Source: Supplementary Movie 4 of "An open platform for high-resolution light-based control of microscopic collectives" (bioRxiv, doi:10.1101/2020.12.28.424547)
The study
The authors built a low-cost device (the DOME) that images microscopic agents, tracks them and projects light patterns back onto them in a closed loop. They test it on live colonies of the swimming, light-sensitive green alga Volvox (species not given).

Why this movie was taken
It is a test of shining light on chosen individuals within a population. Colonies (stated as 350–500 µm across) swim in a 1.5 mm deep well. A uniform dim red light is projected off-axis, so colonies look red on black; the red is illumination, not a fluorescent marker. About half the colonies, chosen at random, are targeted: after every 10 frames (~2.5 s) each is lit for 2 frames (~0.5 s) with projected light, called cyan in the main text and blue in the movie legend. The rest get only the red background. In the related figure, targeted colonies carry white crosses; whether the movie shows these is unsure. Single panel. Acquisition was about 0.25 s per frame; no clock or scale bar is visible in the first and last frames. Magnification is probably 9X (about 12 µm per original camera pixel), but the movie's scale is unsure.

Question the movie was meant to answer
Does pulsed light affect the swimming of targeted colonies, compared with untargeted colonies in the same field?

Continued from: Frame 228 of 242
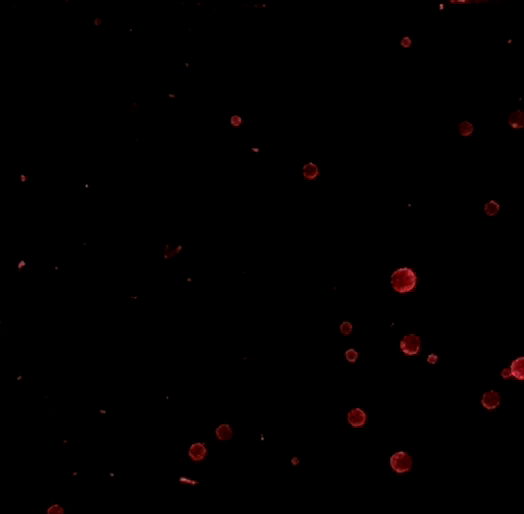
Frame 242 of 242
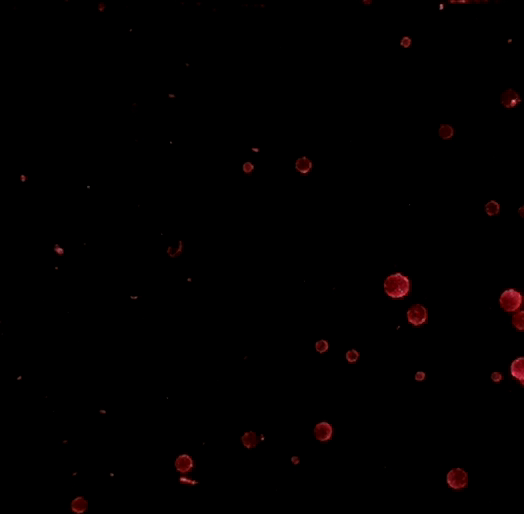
A twentieth pulse, just over 50 s into the series, still briefly weakens flagellar thrust, so the movie ends without the response disappearing. The lit colony below the largest drops to roughly 40% of its speed, then regains its pace within about half a second along the same upward heading. The upper-right colony dips and recovers too, as does the lower-centre one that had been parked for so long. The lower-right one falls to about half before gliding behind the parked right-edge colony. The lit small colony near the one below the largest barely slows, again a weak response in a small, slow swimmer.

The large colony now nearest the lower-right corner, which braked when lit beside the largest one under the eleventh and twelfth pulses, is unlit and cruises steadily, as do the unlit lower-centre swimmers.

The largest colony slowly creeps as its neighbour approaches, so it is not rigidly stuck; flow or weak thrust could move it. A small irregular body that came in from the left traces a smooth arc past fixed specks at about the speed of the fastest colonies, making self-propulsion likelier than drift. The small sphere at the right edge moves clear, but its origin remains unresolved.

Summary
Each Volvox colony swims on the summed beating of the flagellated somatic cells at its surface. Viscous drag stops a colony almost at once when thrust falls, so speed reports flagellar output. Twenty-one pulses about 2.75 s apart (roughly 3 to 58 s; the notes number the last twenty) repeatedly slowed moving lit colonies. Across 88 lit passes, speed fell to a median 58% of its value just before the pulse, against 97% in 153 unlit passes, and returned to nearly its earlier value within 1–2 s, usually on a similar heading. This resembles the brief photophobic slowing to 35–45% described in Volvox rousseletii, where front cells reverse their beat (PMC2920248), but the movie shows neither flagella nor currents. The response weakened little over the movie, and some colonies barely responded.

Long stops had other causes. One colony rested against a fixed particle from about 8 to 32 s, through nine pulses, then left while the particle stayed. Another stopped at lower centre for about 22 s, then swam off and braked under later pulses. Adhesion, surface contact or tilt is likelier there than lasting photoshock. Other colonies parked without light, and some slowed or turned spontaneously.

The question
Yes for short-term speed: pulsed light briefly slows most targeted swimmers while most untargeted neighbours keep moving. The best evidence is the lit–unlit difference, repeated dips (frames 41, 85, 173–191) and colonies acting as their own controls: one stalled when lit but cruised when unlit (frame 110), and another did so across consecutive pulses (151 and 162). A lasting change in heading is not established. Several lit colonies were parked or showed little dip, a few unlit ones dipped and recovered (162, 173, 218, 228), spill light clipped neighbours, and depth and tilt are hidden. The passes come from only some eighteen lit colonies, so they are not independent.

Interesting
First, small lit colonies slowed less on average (median 68% of prior speed, against 53% in large ones), and a few hardly slowed (frames 63, 127, 242). Size is not the whole story: the small, fast upper-right colony was among the strongest responders (74, 85), and the small bottom colony dipped mildly again and again (151–184). Age or swimming vigour could matter. Confidence is low, with few colonies and weak trends. Dose–response tests on age-matched colonies would settle it.

Second, light on part of a colony sometimes nearly stopped it without turning it (191), yet another curved toward its lit side (74). The outcome may depend on which somatic cells are hit, since front cells are more light-responsive in Volvox generally. Confidence is moderate for braking and low for steering. Spots aimed at known poles, with flagellar flow imaged, would test this.

Third, the broken, curled outline at left turns over steadily, returning to nearly the same appearance about every 27 s (compare frames 23, 133 and 242), and creeps about its own width while nearby specks stay fixed. So regular a rotation, unrelated to the pulses or to passing swimmers, suggests somatic cells still beating on a ruptured colony. Confidence is moderate, as a hidden passenger could also drive it. High-magnification imaging of flagella, with tracer beads and a viability stain, would distinguish these.

